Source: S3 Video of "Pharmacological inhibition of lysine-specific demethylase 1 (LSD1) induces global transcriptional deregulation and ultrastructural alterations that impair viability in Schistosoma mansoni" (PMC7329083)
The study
The authors treat juvenile (schistosomula) and adult S. mansoni in culture with MC3935, a synthetic inhibitor of lysine-specific demethylase 1, and compare them with worms given only the solvent, DMSO. Adult worms were recovered from infected hamsters 42-49 days after infection and set up as male-female pairs, 10 pairs per 60-mm dish, at 37°C in 5% CO2, with medium renewed every 24 h.

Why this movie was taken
It is the solvent control for the adult worms, kept with DMSO (0.25% where the paper gives a dose) and no inhibitor for 96 h. A companion movie shows adults given MC3935. It is a single-panel transmitted-light view from an optical microscope, with no fluorescent marker or stain described; colours are only the natural look of worms and medium. There are 242 frames. Frame interval, playback speed and scale are not stated, and no clock or scale bar is visible in the two frames checked.

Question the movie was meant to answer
What are the movement, pairing, attachment to the dish, body appearance and egg laying of adult worms after 96 h in solvent alone?

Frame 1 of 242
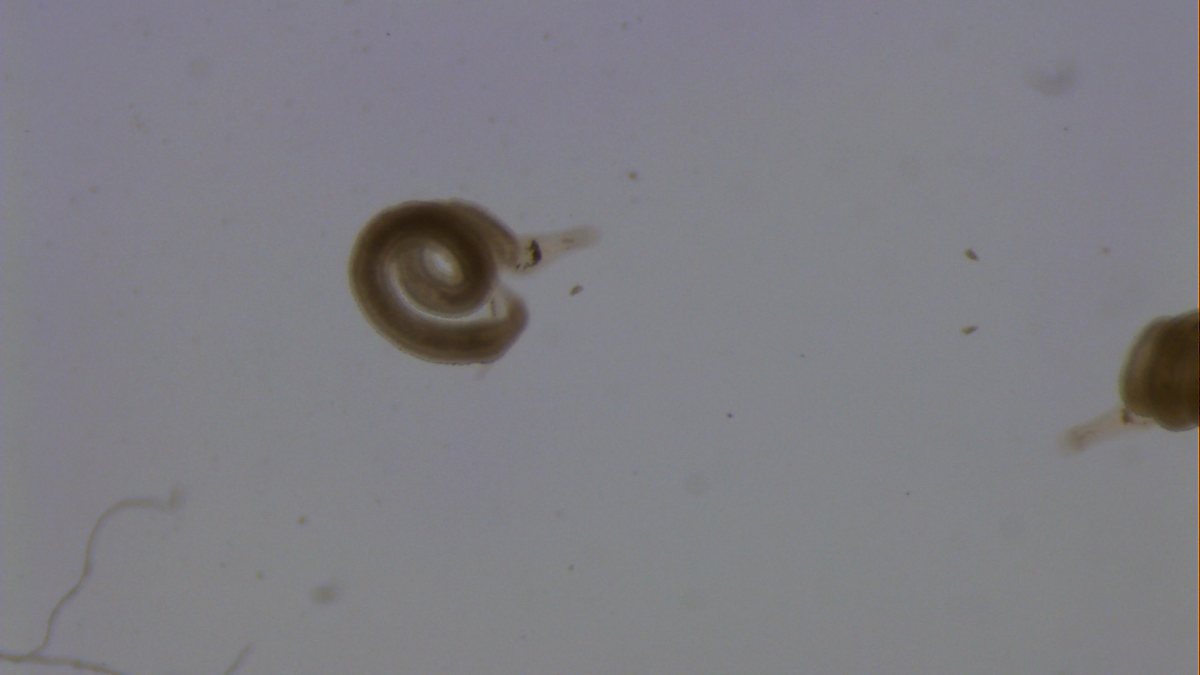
These are adult blood flukes, which normally live in mesenteric veins as pairs. The muscular male grips the vein wall with oral and ventral suckers and folds his broad hindbody into a gynecophoral canal around the slender female. Both feed on blood, leaving dark hemozoin in the gut, and pairing keeps the female sexually mature and laying. Body-wall muscles under nervous control drive bending, while the living tegument covers the worm and takes part in nutrient uptake. LSD1 removes methyl marks from histones, so blocking it could disturb the gene expression behind all these functions. This movie supplies the baseline: 96 h in solvent alone.

The central worm, probably a male from its thick body, holds a tight, smooth-edged spiral with its narrow, translucent forebody extended. Dark granules at the base of the forebody are probably hemozoin near the start of the gut ceca. A slender strand with a dark inner line runs from beside that base behind his tail, and its pale tip shows beyond the tail; it may be part of a female held in the canal. A second worm, partly in view, has a similar build. The body outline shows no obvious blebbing or collapse. Three small brown ovals nearby are about the right size relative to the worm to be eggs, though debris is possible. One frame cannot show movement or whether the suckers are attached.

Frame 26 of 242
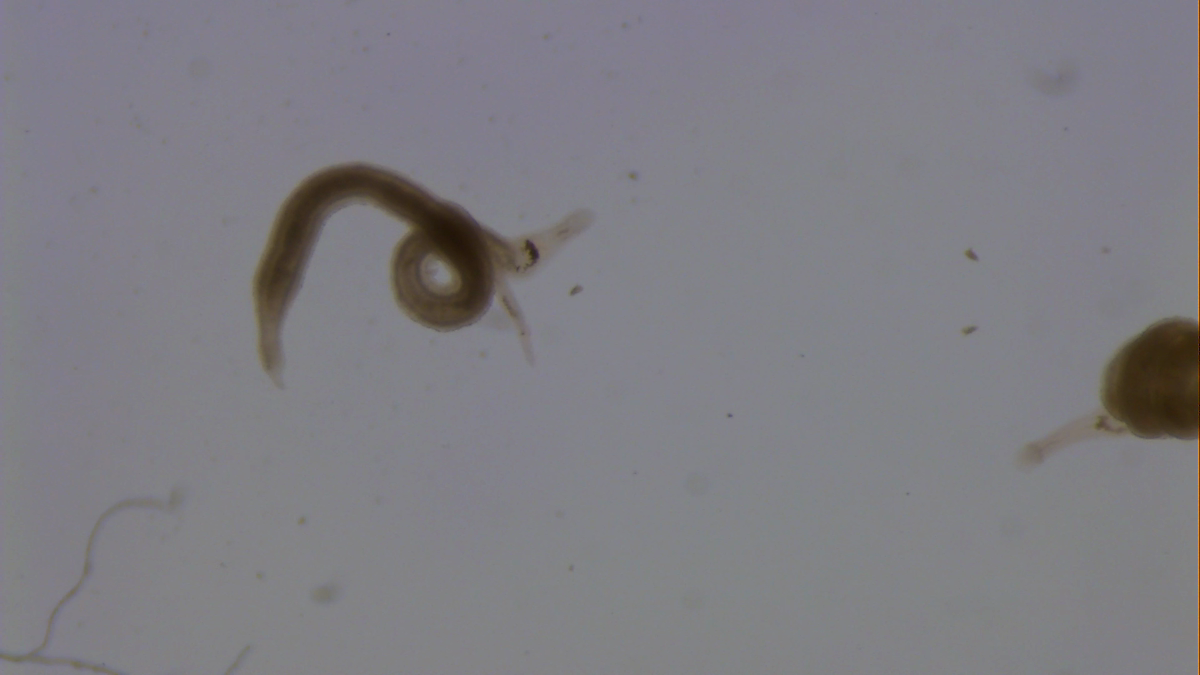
The worm's body wall is actively working: the central male unrolls the outer turn of his spiral and sweeps his hindbody outward, while the inner loop stays coiled. Such regional control fits nerves driving separate muscle blocks, probably with longitudinal fibres relaxing inside the bend as those opposite shorten. The tail goes from blunt to long and tapered, as expected when circular muscles squeeze a fluid-filled, skeleton-free body. The nearby brown ovals stay put, so drifting medium is not moving him.

His forebody only tilts, its base nearly fixed, so the ventral sucker may be gripping the dish, though the coil's weight could also hold it. As the tail clears, the slender strand is exposed along its length. It emerges beside the forebody base, near where the canal opens at the front, and carries a pale tip, a thin cross-mark behind that, then a dark inner line. A free female in the companion movie shows the same order at her head end, so this is probably the front end of a female (oral sucker region, then the start of her gut), which makes a pair likely.

The second worm first shortens and then extends its forebody, a probing movement. No new egg-like ovals appear.

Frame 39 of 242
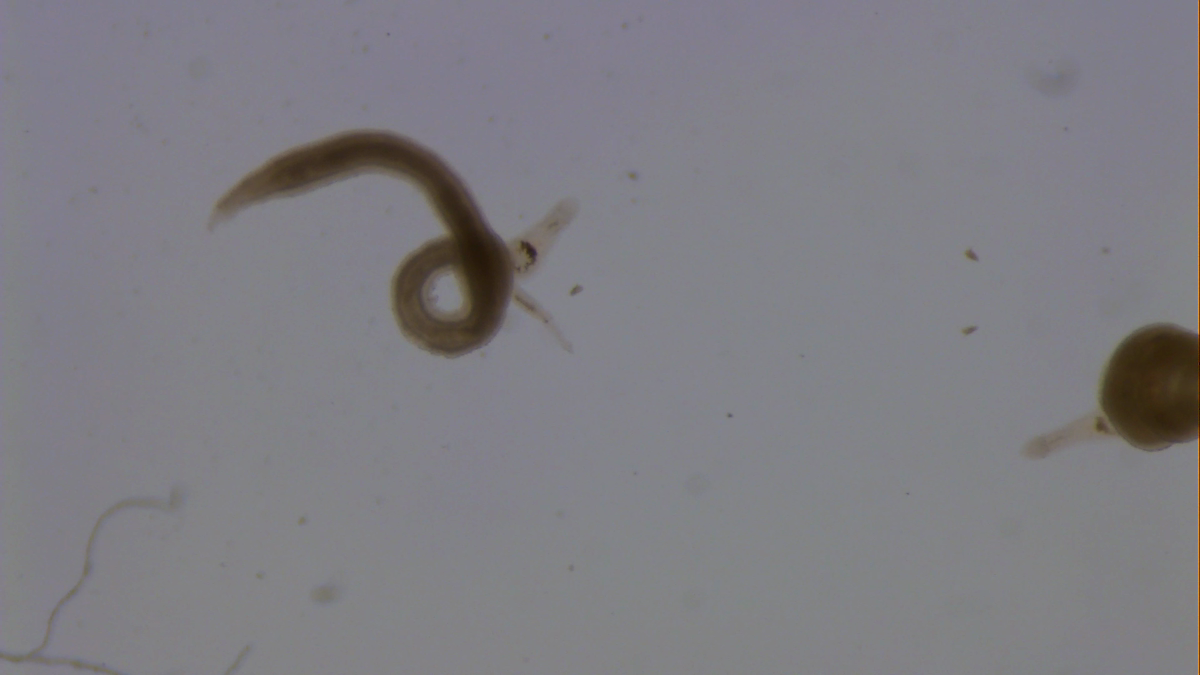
The male keeps straightening his hindbody by active bending. In one steady sweep without reversal, the tail swings outward and the bend behind it opens, probably as longitudinal muscle inside the curve relaxes and the opposite side shortens. The remaining loop now also loosens and its central gap lengthens, so the earlier split between a moving tail and a still coil was only partial.

The granule-bearing base of the forebody hardly shifts while the loop beside it moves and the forebody tilts. That strengthens the case for an anchor there, probably the ventral sucker, but attachment is not directly visible.

The slender process, probably the female's front end, swings outward about its root beside that base, turning the same way as the male's forebody and keeping roughly a right angle to it. The two front ends are therefore probably pivoting together on the anchor, as expected if she is held in the canal, although some bending of her own is possible.

The second worm again shortens and re-extends its forebody, so this probing repeats. Neither worm shows obvious surface damage, and no new egg-like ovals appear.

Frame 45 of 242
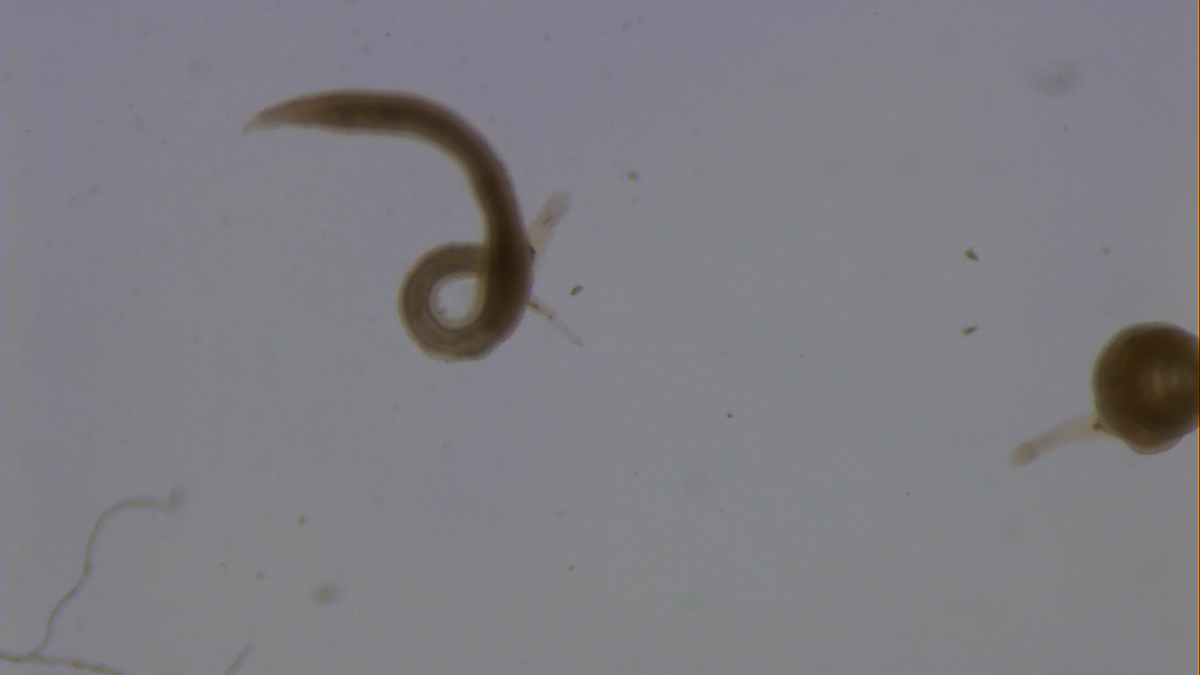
The male continues uncurling from the tail end forward: the hindmost body is now nearly straight, and the remaining bend lies closer to the loop. Straightening is steady and without reversal, which fits longitudinal muscle lengthening in sequence along the inside of the curve while the outside shortens. It supports coordinated motor control after 96 h in solvent, rather than isolated twitching.

The loop keeps its curl but widens slightly and slides sideways over the base of the forebody. The dark gut granules are now nearly hidden because the body covers them; they barely move themselves, so this is not loss of gut content. That still fits an anchor at the ventral sucker, though not proof of one.

The slender process swings a little further outward as the male's forebody tilts further the same way, so the front of the likely pair still turns together about the fixed base, with no sign of separation.

The second worm slowly extends its forebody again, its coil shifting slightly the same way. No new egg-like ovals appear.

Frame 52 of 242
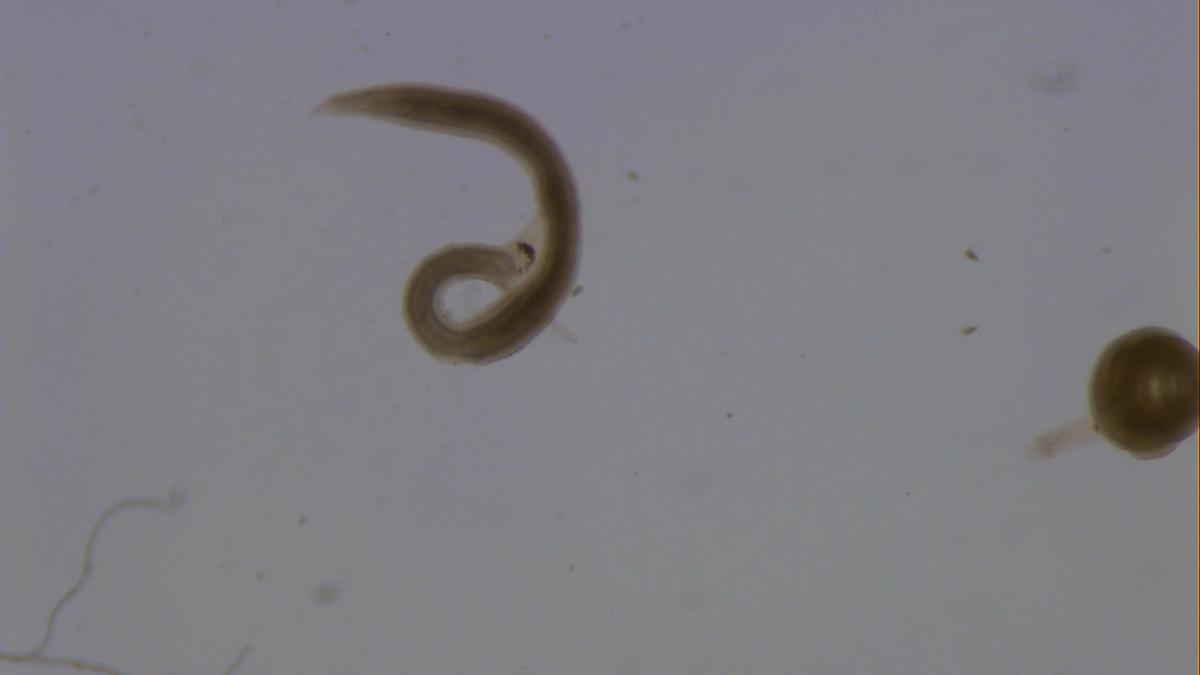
The male's opening movement now reaches the front loop. As that loop unbends, it swings the hindbody sideways with only modest change in tail shape, as expected if most of the current bending is near the front and the rear is carried along. The sweep remains steady, extending the tail-to-front progression seen earlier.

The hindbody passes across the base of the forebody, so the dark gut granules re-emerge on its inner side almost where they were. This confirms that they had been covered, and keeps an anchor there plausible. The forebody tip disappears behind the advancing body; coverage is enough to explain this, though some retraction is possible.

The slender process nearly holds its tip position while the male's edge advances over it, so the moving loop is not carrying it. That fits a female's front end held beside the anchored forebody base, and pairing remains probable, not shown.

The second worm shortens its forebody again. No new egg-like ovals appear.

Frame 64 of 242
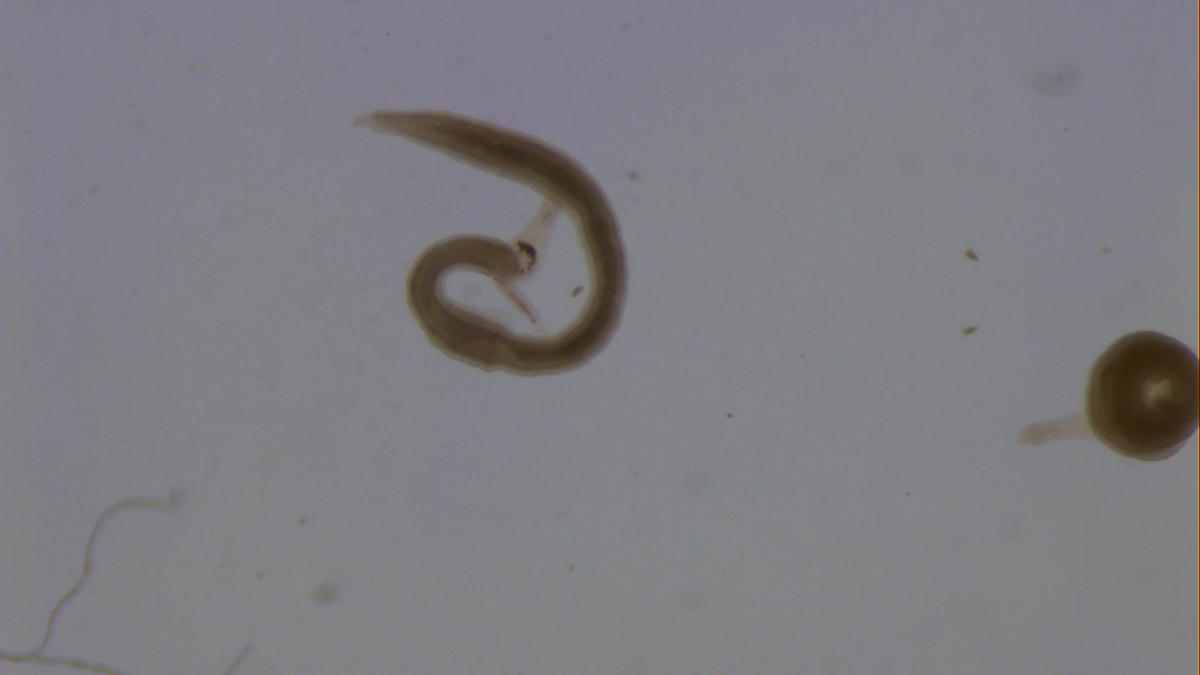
The male keeps opening his front loop, but the steady outward sweep has ended: his tail tip swings on by about one body width, then drops part of the way back while the mid-body still bows outward. Longitudinal muscles in the two regions are therefore probably shortening and relaxing independently. His granule-bearing forebody base stays nearly fixed, still consistent with a ventral sucker anchor.

As his body moves aside, the slender process is seen to arise at that base, near where the canal opens at the front. Its dark inner line and cross-mark are exposed, supporting it being the likely female's anterior end with her esophagus or gut inside. The root holds while the process swings back toward the coil by roughly a third of the male's width. She may be bending herself, but the hindbody is sliding across her at the same time and could be dragging her. The tip is still mostly under him, so withdrawal is not shown.

The egg-like oval inside his curve is the one formerly outside it; he passed over it, so it is not newly laid. The second worm re-extends its forebody.

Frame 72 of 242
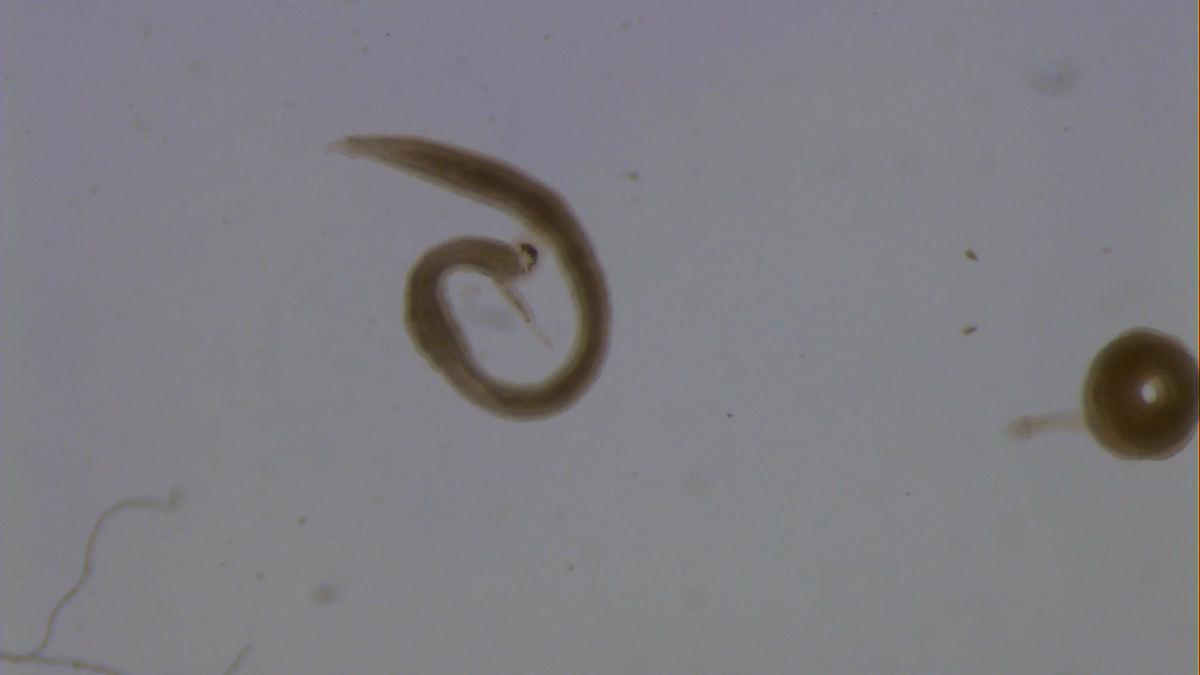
The male is still enlarging his front loop, but the bend is being redistributed rather than simply opened. The loop's far curve pushes outward while the hindbody moves back over the forebody base and the tail keeps drifting slowly the same way. Longitudinal muscle is probably relaxing along the loop as other segments adjust, so his regions still move in a graded, coordinated way. The dark gut granules barely move, again consistent with a ventral sucker anchor there.

His forebody disappears beneath the advancing hindbody, as does the egg-like oval; coverage explains both.

As the male's edge moves away, the slender process shows its whole pale tip beyond the cross-mark and dark inner line. The tip had therefore been hidden, not withdrawn. The process swings slightly further toward the coil early on, then holds still while the loop continues outward, so it is not carried by the loop. A female's front end, held beside his forebody base, is the likeliest reading. A separate faint pale fleck lies still inside the loop and is probably debris.

The second worm extends its forebody slightly further, and its coil's central gap opens. No new egg-like ovals appear.

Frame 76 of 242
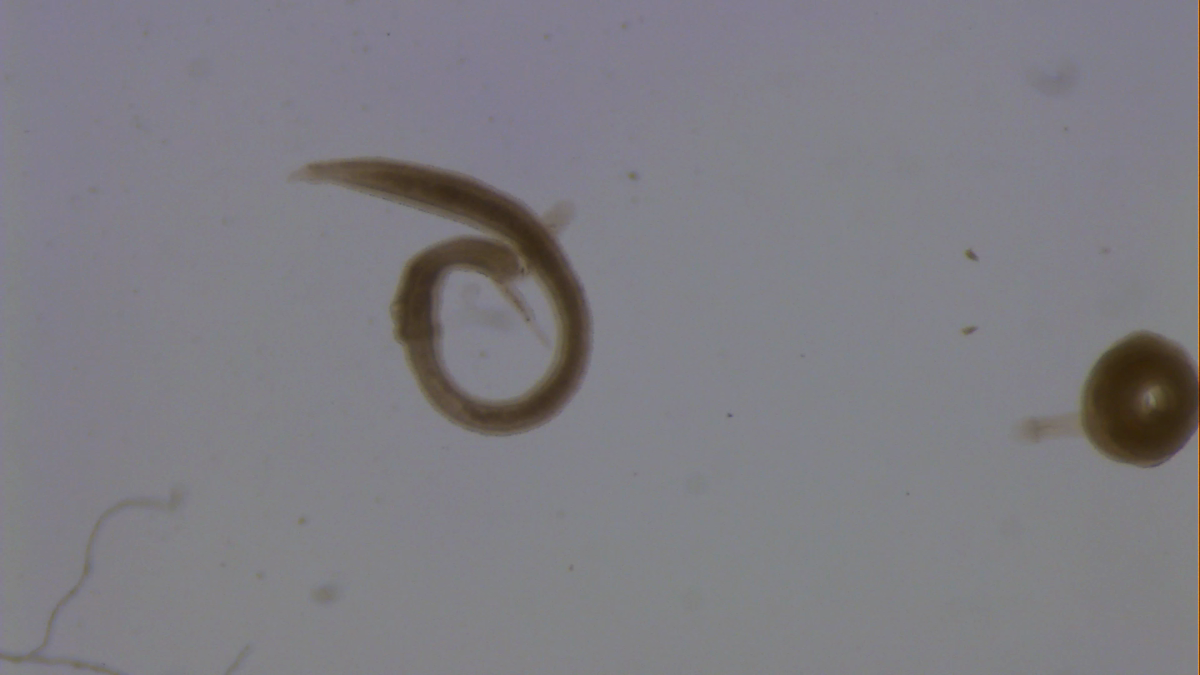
The male is redistributing his curl, and one segment now appears to be contracting locally. On the far side of the loop, opposite his forebody base, the body wall bunches into small outer folds with a sharp step across the body. This probably reflects shortening of longitudinal muscle that wrinkles the tegument, though a twist or a shift at the canal edge could look similar. Meanwhile the loop rounds out and the hindbody slides back over the forebody base, quickly at first and then slowing, with the tail carried along.

The pale forebody emerges on the hindbody's outer side, its tip nearly still, confirming that it had been covered rather than withdrawn. The gut granules are covered in turn. The slender process also stays put while the loop changes shape, so it is held at the forebody base; whether it is a female's front end remains unproven.

The second worm slightly shortens its forebody and its coil's gap narrows. No new egg-like ovals appear.

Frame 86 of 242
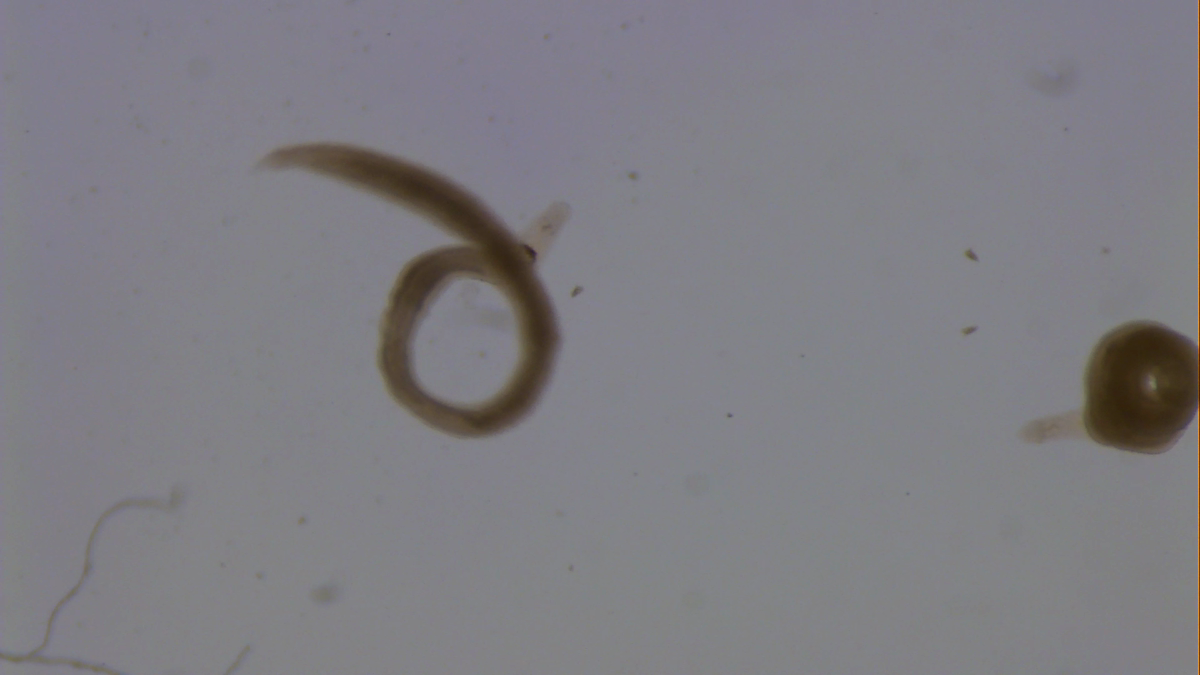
The male switches from widening his front loop to tightening it again. The loop first lengthens away from his forebody base, then shortens while his hindbody keeps sliding back across that base, fastest at the end, when the tail is also carried outward. Longitudinal muscle on the inside of the curve is probably shortening again, so his motor activity is reversible as well as regional. The outer folds and the step across the body on the loop's far side fade meanwhile, which favours a brief local contraction or twist over lasting tegument damage.

The gut granules re-emerge on the hindbody's other side with more of the pale forebody, little displaced, so the base still behaves as an anchor. The slender process is progressively covered by the hindbody; its disappearance is no evidence of withdrawal or separation. The egg-like oval reappears where it had been covered, so it is not newly laid.

The second worm's forebody becomes slightly broader as its coil shifts, consistent with continued small contractions.

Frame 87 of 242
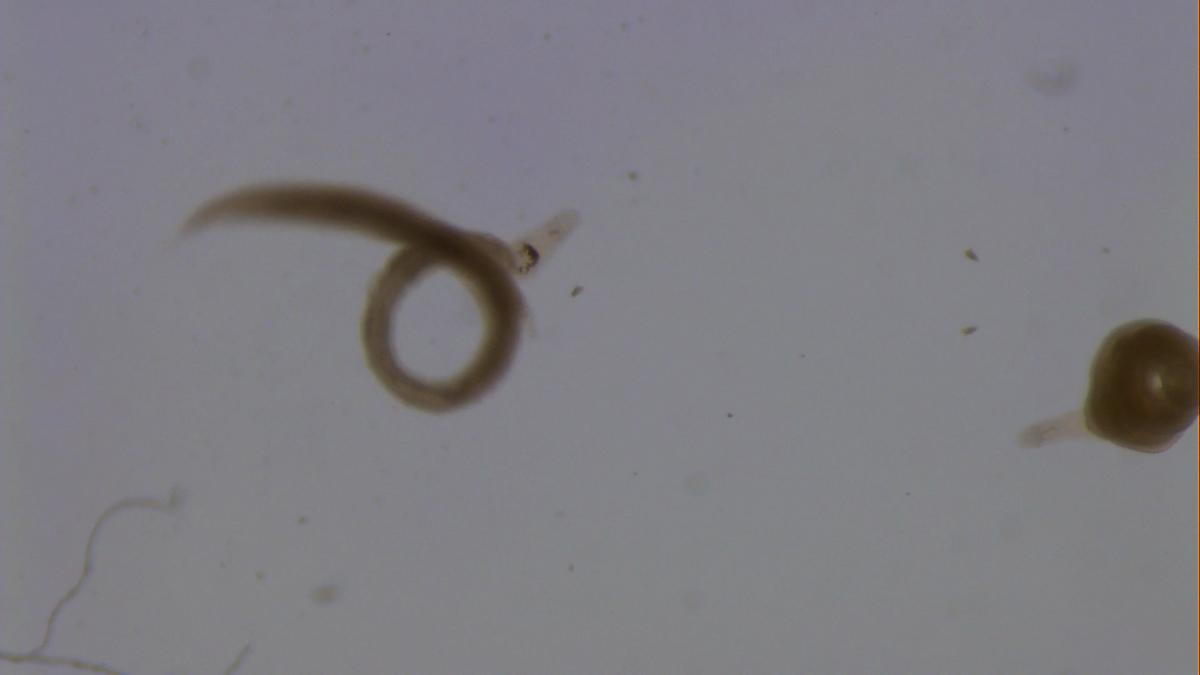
The male tightens his front loop in a sudden jerk, a much larger step than the gradual movement before it. The loop becomes smaller and rounder and pulls away from his forebody, while the hindbody and tail swing along with it. This is probably a rapid shortening of longitudinal muscle on the inside of the curve. The hindbody looks blurred, as expected of fast motion or lifting out of focus. A few skipped frames could exaggerate the speed, but the second worm barely changes and the egg-like ovals hold their places, so a long gap or a current in the medium is unlikely.

The gut granules, now fully uncovered, barely move, and the forebody tip only tilts. An anchor near the ventral sucker therefore resists even this stronger pull, though the grip itself is not visible. A pale stretch of front body is exposed between granules and loop.

A faint slender tip now shows at the loop's outer edge, probably the process hidden earlier, which argues against its withdrawal. Pairing remains unproven.

